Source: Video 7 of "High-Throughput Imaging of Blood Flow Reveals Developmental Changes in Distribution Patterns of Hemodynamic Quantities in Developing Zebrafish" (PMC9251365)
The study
The authors film fluorescent red blood cells in living, anaesthetised zebrafish embryos and larvae, 2 to 6 days post-fertilization (dpf), on a stereomicroscope, and use the recordings to estimate flow speed, vessel diameter, hematocrit (share of vessel volume filled by red cells) and wall shear stress in trunk vessels.

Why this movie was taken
It belongs to a separate validation set of seven 2 dpf fish injected with control or gata1 morpholino, used to check the hematocrit, diameter and heartbeat measurements. This fish, C2, received control morpholino. The line is Tg(gata1:dsRed);Tg(kdrl:EGFP): red is dsRed in red blood cells, green is EGFP in endothelial cells; yellow is where the two overlap. Single panel, mid-trunk to tail, 80x magnification; head-to-tail runs left to right and dorsal is up in the paper's aligned images. Recorded at 100 fps for 2000 frames, played at 100 fps; this file has 600 frames. A small date and clock stamp is at upper left, hard to read. No scale bar.

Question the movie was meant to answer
How are red blood cells distributed among the trunk and tail vessels of this fish, and how do they move over time?

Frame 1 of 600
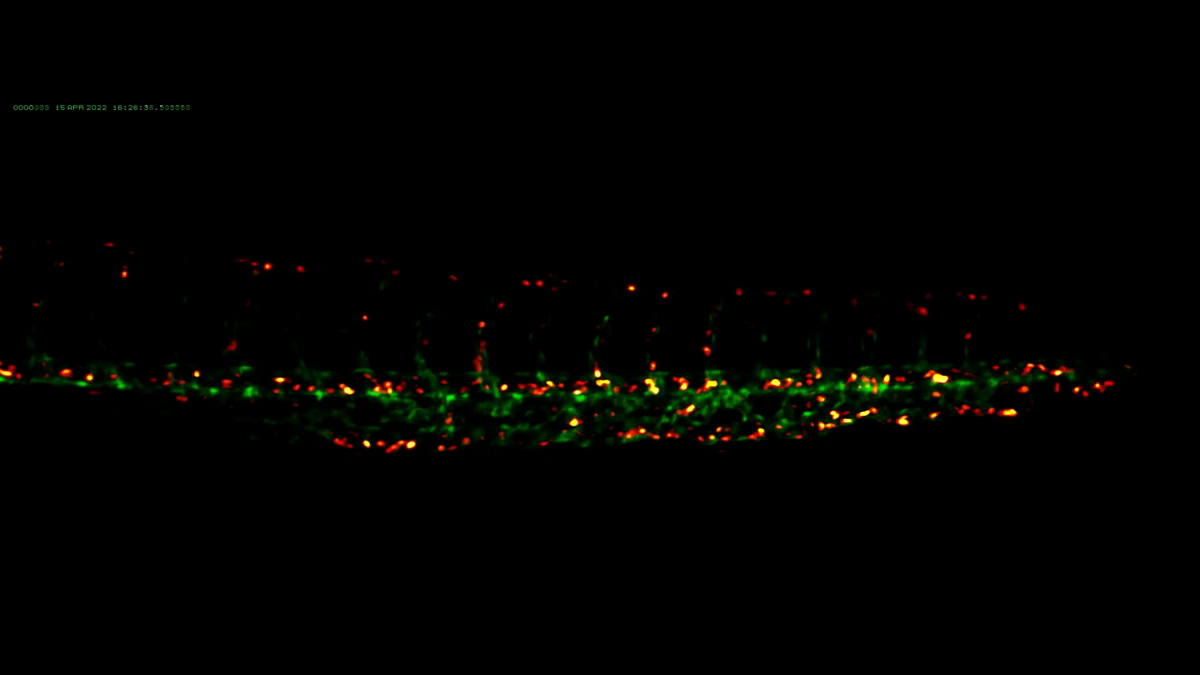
The blood of a 2 dpf zebrafish circulates here through a simple trunk and tail loop. In embryos of this age, the heart drives primitive, nucleated red cells tailward along the dorsal aorta. They turn near the tail tip and return through the caudal vein and its plexus. Some detour up arterial intersegmental vessels into the dorsal longitudinal anastomotic vessel and drain back through venous ones. gata1-driven dsRed marks the red cells and kdrl-driven EGFP the endothelium, so the recording can test how flow shares cells among branches and whether hematocrit and heartbeat can be measured. Control morpholino should leave gata1, and therefore red cell production, intact.

This fish has a well-populated circulation. Red cells line the aorta in a broken file and gather along the ventral edge of the tail, probably in the main venous channel, while the endothelial meshwork of the caudal plexus between them holds fewer. Only isolated cells occupy the intersegmental vessels and the dorsal anastomotic vessel, but their presence there suggests those paths are already perfused. Overlapping signal probably reflects bright cells lying over or under endothelium, not cells expressing both reporters. Flow direction and speed cannot be read from one frame.

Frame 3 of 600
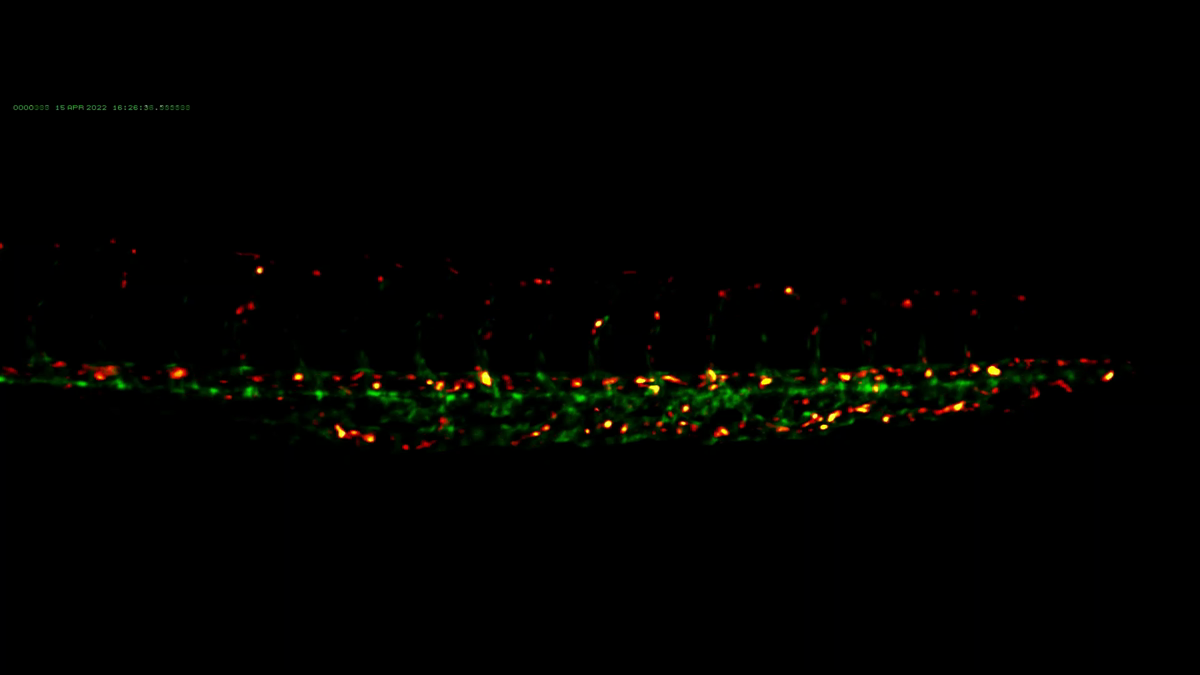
Blood is now visibly running the full trunk-tail loop. Near the tail tip, a bright red-cell cluster in the dorsal aorta moves tailward while another along the ventral edge returns headward, which supports reading that ventral path as the main venous return. Clusters in the aorta closer to the trunk travel farther over the same interval, as expected nearer the heart and before the aorta has lost flow to its side branches.

The intersegmental vessels are perfused in both directions. One cell climbs dorsally out of the aorta, marking an arterial vessel, while cells two segments tailward descend toward the axial vessels, marking a venous one. In the dorsal anastomotic vessel some cells drift headward and others tailward, so local pressure at each junction probably sets direction.

Tracked cells in the aorta, vein and anastomotic vessel all advance farther in the second step than in the first. The steps are even, about 33 ms each, so this is most simply the systolic push spreading through the network.

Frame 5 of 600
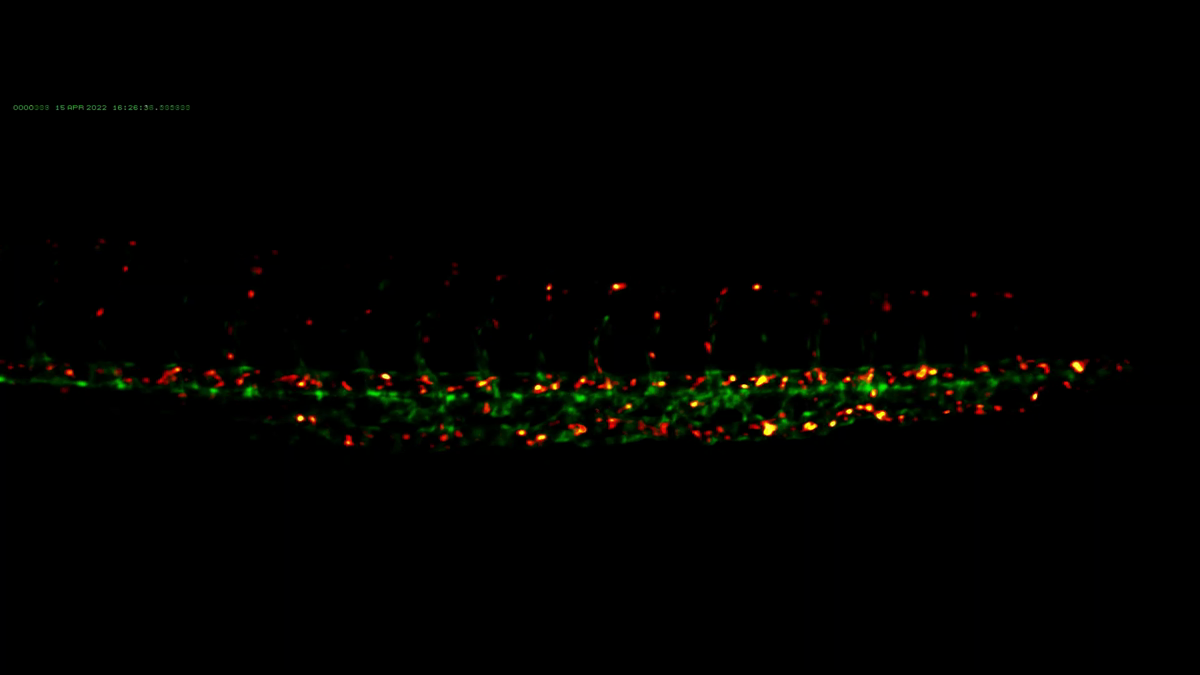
The heart's push is passing its peak, and its decline reaches the parts of the loop at different times. Red cells in the aorta slow in the second step without reversing. A bright cell climbing an arterial intersegmental vessel covers about half as much distance as in the first step, then enters the dorsal anastomotic vessel with a second cell close behind and turns tailward. A cell descending the neighbouring venous intersegmental vessel slows by about a third.

The ventral vein has not slowed yet: cells there return headward at least as fast as in the step before. Blood must cross the tail-tip turn, plexus and side branches before the pulse fills the vein, so wall compliance and branch resistance probably delay it there by about a frame (33 ms). Few cells can be tracked over so short an interval, so the size of this lag is uncertain.

At the tail tip, bright cells leave the turn and head back along the ventral edge, directly supporting the arterial-to-venous return there.

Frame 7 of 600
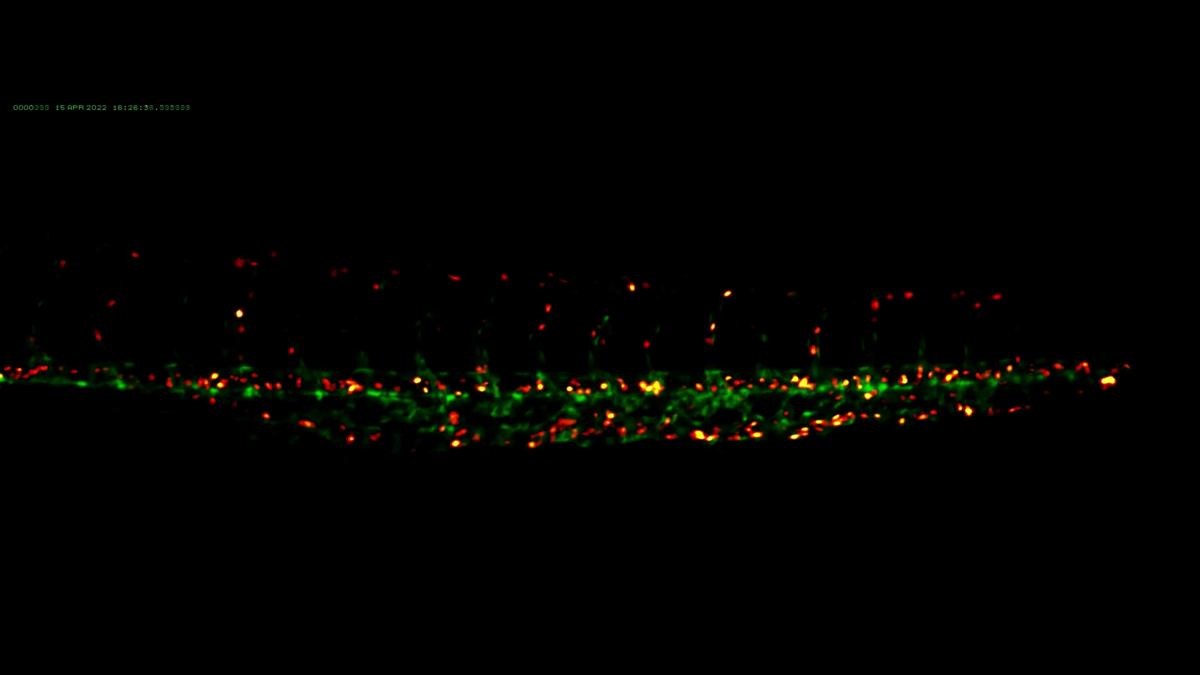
The tail-tip turn is now caught directly: a bright red-cell cluster at the end of the dorsal aorta first advances tailward, then bends ventrally toward the venous return. The dorsal loop also shows its draining half. A bright cell in the dorsal anastomotic vessel moves headward to the top of a venous intersegmental vessel, while cells ahead of it descend toward the axial vein.

The pulse is not in step across the network. Trackable aortic cells slow during the second half of the interval, whereas a cell descending a venous intersegmental vessel and a headward-moving cell in the anastomotic vessel speed up. Wall compliance and branch resistance probably delay the pulse in the side loops. These few cells also pass bends and junctions that could change their pace, so the length of the lag remains uncertain.

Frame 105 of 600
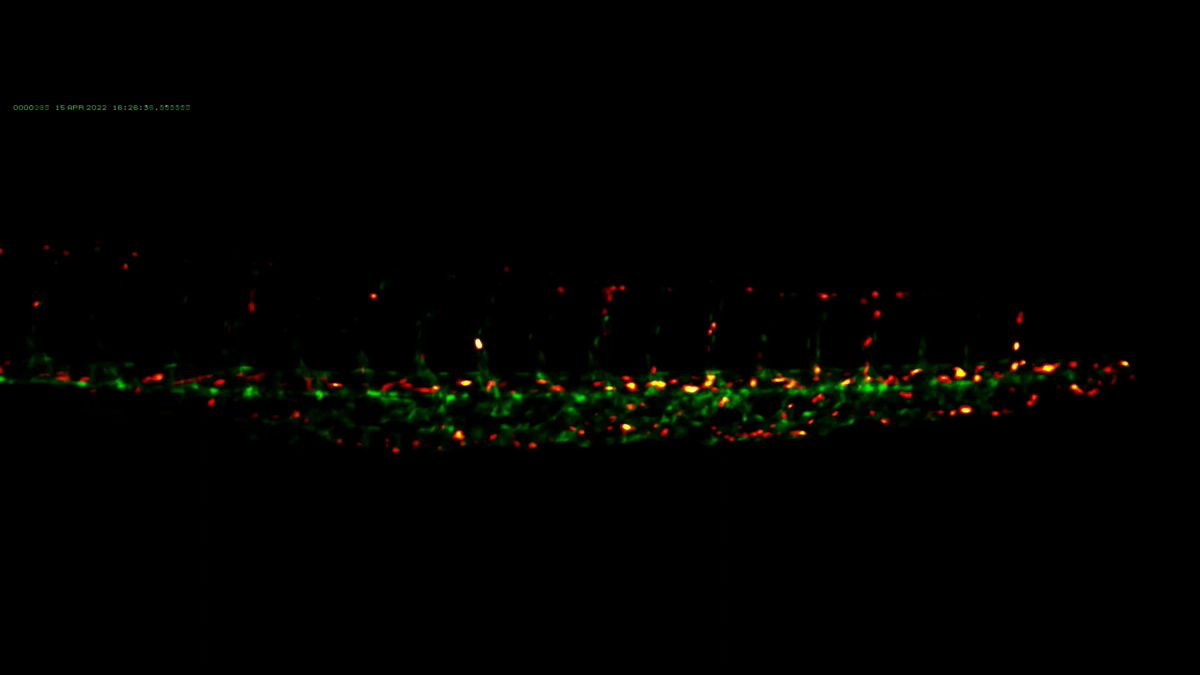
Each heartbeat sends a pulse through the whole loop, and the network damps and delays it on the way. About ten beats pass in this interval, one every ten frames. A bright aortic cluster almost stalls, then surges tailward about tenfold faster per frame. The ventral vein returns cells headward throughout, and its pace rises only two- to fourfold, a frame or two after the aorta, as expected if wall compliance and the branching plexus smooth the pulse.

Cells climbing an arterial intersegmental vessel speed up along with the aorta and spill into the dorsal anastomotic vessel. Cells in neighbouring venous vessels accelerate about one frame later, so the delay is clearest on the draining half of the side loops.

Not all cells pass freely. One cell that reached the plexus less than a beat before has lodged there and stays put, so it is probably a circulating red cell caught in a narrow or sluggish channel. In the last artery near the tail tip, cells creep dorsally in diastole and step forward only with each surge. The ventral vein holds about 40% less red-cell area than at the start, so local hematocrit probably fluctuates.

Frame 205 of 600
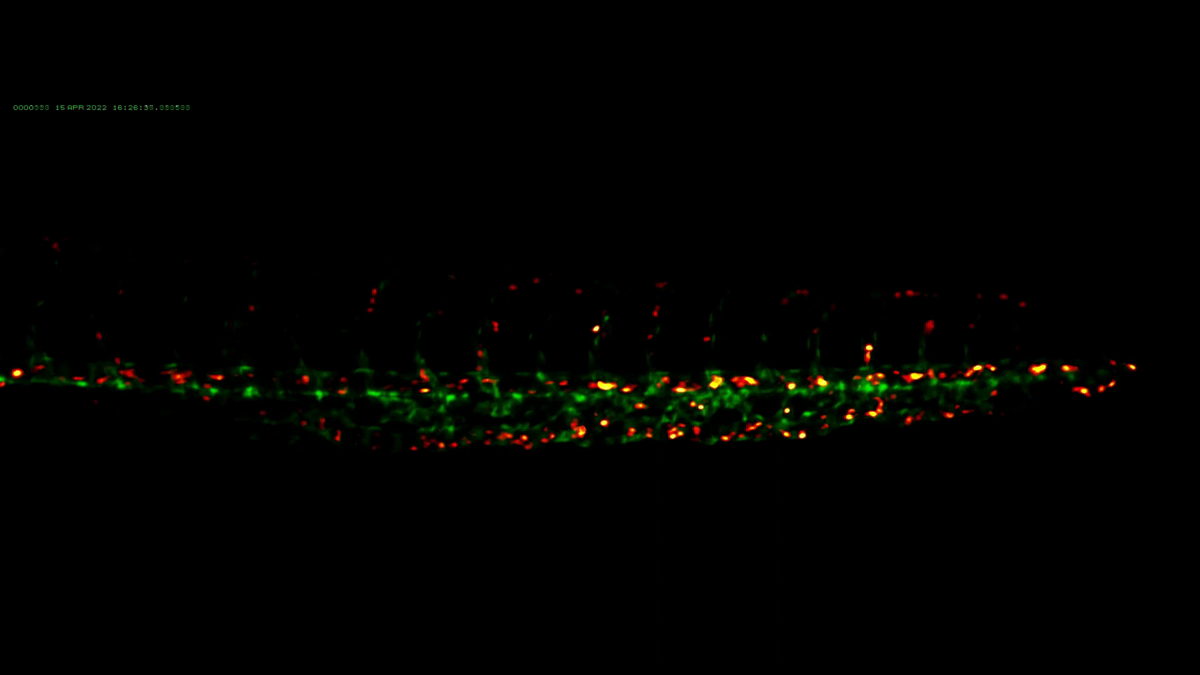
The circulation holds a steady working pattern, with flow routes unchanged but red cells redistributed among them. The ventral vein again holds about 40% more red-cell area, and cells stay abundant there through a whole heartbeat. The thinner return seen earlier was therefore probably a passing fluctuation, as expected when plexus channels share cells unevenly, rather than a loss of cells. The cell lodged in the plexus is gone too: it held for about 40 frames, roughly four beats, which favours brief trapping over attachment to the tissue.

Intersegmental vessels keep their identities. The mid-tail artery that was feeding the dorsal anastomotic vessel still carries cells upward, and the next two vessels tailward drain downward. Late in the beat, aortic cells creep tailward without reversing, then surge about fivefold. A climbing cell leaps roughly threefold or more at the same moment, while descending cells speed up less and slightly later, supporting damping and delay across the side loop.

The last artery near the tail tip has carried a dense train of cells. One at its top barely moves in diastole, then edges on toward the anastomotic vessel with the surge. The path is therefore open but slow, probably because little pressure is left to drive it.

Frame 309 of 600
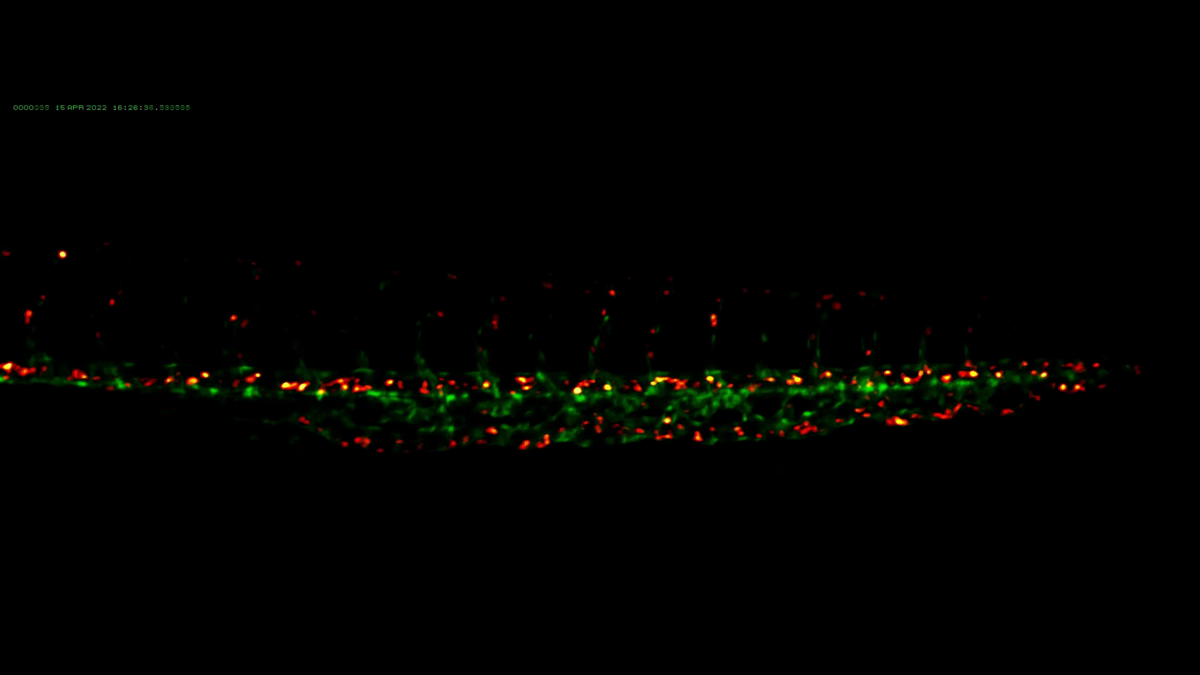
The circulation keeps the same routes, but its last artery has nearly run out of red cells. After carrying a dense train, this vessel near the tail tip shows almost none from about frame 237, apart from one faint cell, while the aorta beneath it stays populated. Plasma skimming at a low-flow branch or a temporary narrowing at its mouth could cause this; the movie does not show which. The faint cell now creeps headward along the tail end of the dorsal anastomotic vessel and then speeds up, so the path remains open.

The next two arteries headward still fill. During a beat, cells leave the aorta and climb both. These arteries probably set the headward direction of the dorsal flow, because the next vessel headward drains it. One cell hesitates at the top, then drops most of the way to the axial vessels. It accelerates within about a frame of the aortic surge, so any delay in this draining limb is short. The mid-tail artery and its two draining neighbours keep their directions, while the ventral vein stays populated and returns cells headward throughout the beat.

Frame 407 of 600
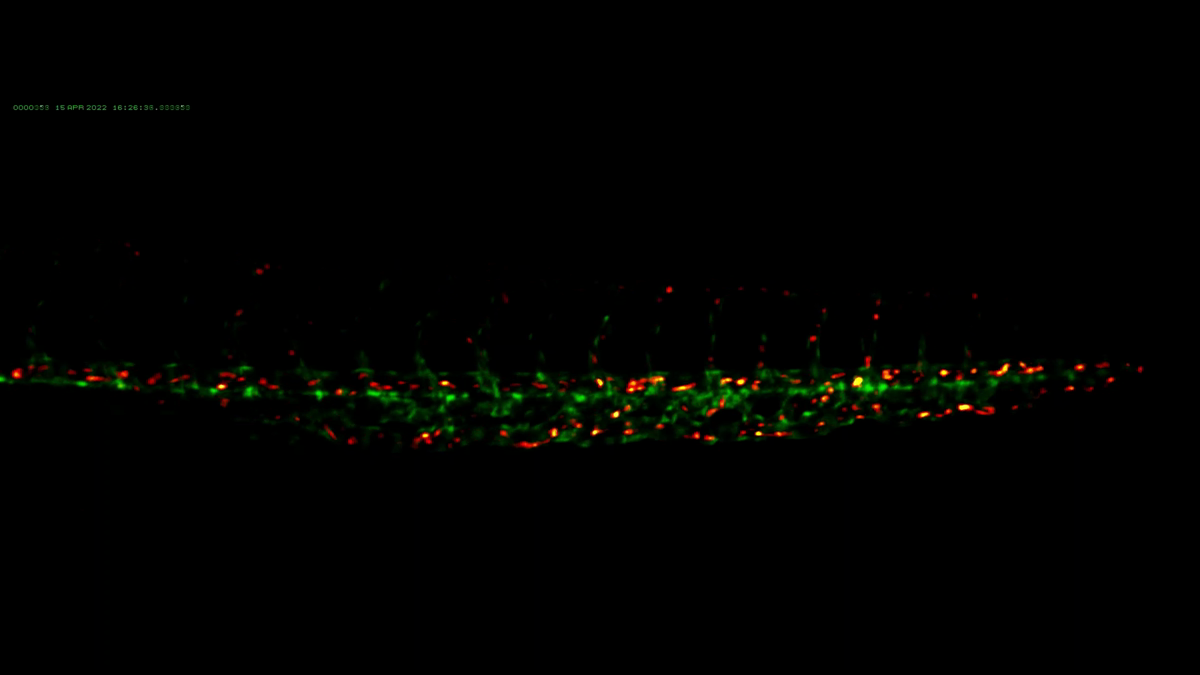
The circulation keeps its routes about ten heartbeats later, although different cells now occupy them. The mid-tail artery still carries cells toward the dorsal anastomotic vessel, and the vessel just tailward still drains. Near the tail tip, a cell climbs the second-to-last artery and reaches the anastomotic vessel, while the last artery stays empty of red cells. This stability of direction suggests that connections and local pressure differences, rather than each beat, set it.

During the beat, aortic cells creep tailward and then surge roughly fivefold, probably at systole. Climbing and draining cells in the neighbouring mid-tail vessels accelerate within about a frame of each other, so the delay across a side loop is short. The pulse also reaches the veins. Ventral cells returning from the tail-tip turn almost pause, then speed up about threefold or more, and the mid-tail vein quickens roughly threefold.

The plexus site that held a cell earlier has caught red cells again, since about frame 316. Two elongated cells now lie along it and rock without passing on, which points to a slit-like channel about as narrow as the cells.

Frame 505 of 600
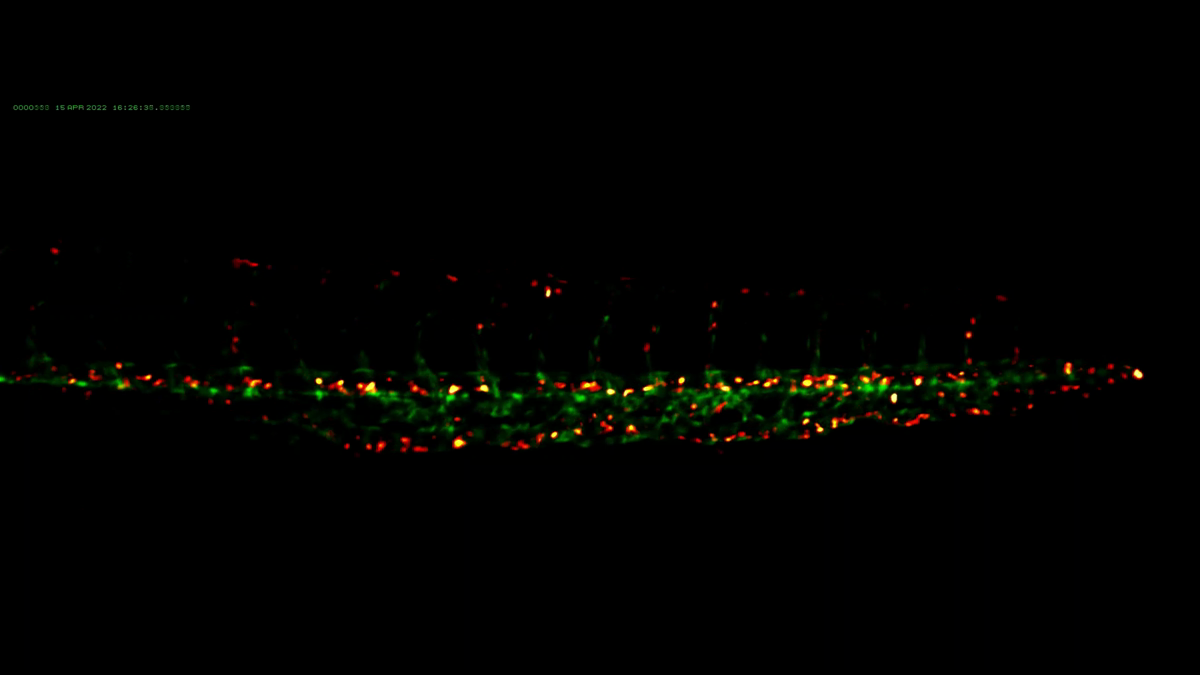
The side loops still route cells as before, and the draining half of one can now be followed from the anastomotic vessel downward. Cells climb a tail artery, turn headward in the dorsal anastomotic vessel, and a close pair rounds the junction into a venous intersegmental vessel. This headward flow slows to about a third of its speed mid-beat, then begins to recover without reversing. Farther toward the trunk, a bright cell moves tailward along the anastomotic vessel, almost stalls in diastole, then edges ventrally into a venous vessel. Headward and tailward streams meet there and probably drain together.

Near the tail tip, a bright cell carried tailward in the aorta drops ventrally out of it within a frame or two and then drifts headward through the plexus. It probably took a direct channel from aorta to plexus, bypassing the tail-tip turn, although overlapping vessels cannot be excluded in this projection. Late in diastole a pair of cells creeps up a tail artery, and a cell at the tail-tip turn barely moves. The last artery has carried red cells again since about frame 437.

The plexus site seen in the previous frame still holds cells, but its signal has dropped and refilled in between. Different cells probably lodge there in turn, which favours trapping in a narrow channel over one cell attached to the tissue.

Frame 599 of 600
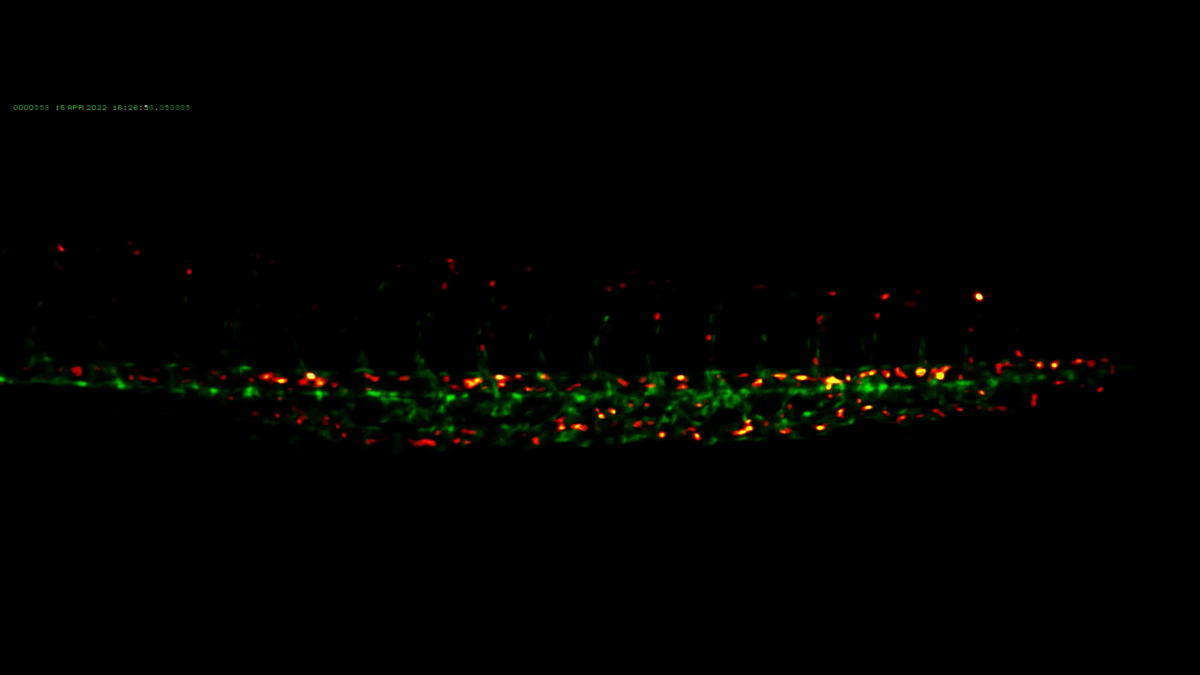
The circulation ends the recording with the same routes and heartbeat rhythm, and one more pulse shows both halves of the dorsal loop together. Aortic cells creep tailward, then surge roughly tenfold, probably at systole. Cells climbing several trunk intersegmental arteries accelerate with them, and a bright cell near the tail tip ascends to the dorsal anastomotic vessel. Farther headward, a cell drifts headward along that vessel, turns down a venous intersegmental vessel and drops about three times faster per frame. Its acceleration comes about one frame after the climbing cells', although rounding the junction could account for that.

The ventral vein remains populated and returns cells headward. The sluggish cell at the tail-tip turn has rounded into the venous return. The plexus site that had held cells emptied by about frame 540 as the last one slipped away, so these cells were lodged, not fixed in place.

Red cells remain dense in the axial vessels but sparse in the dorsal loop. Small inflow and plasma skimming at branch points probably both contribute. Routes have persisted from beat to beat, probably because connections and pressure differences stay stable.

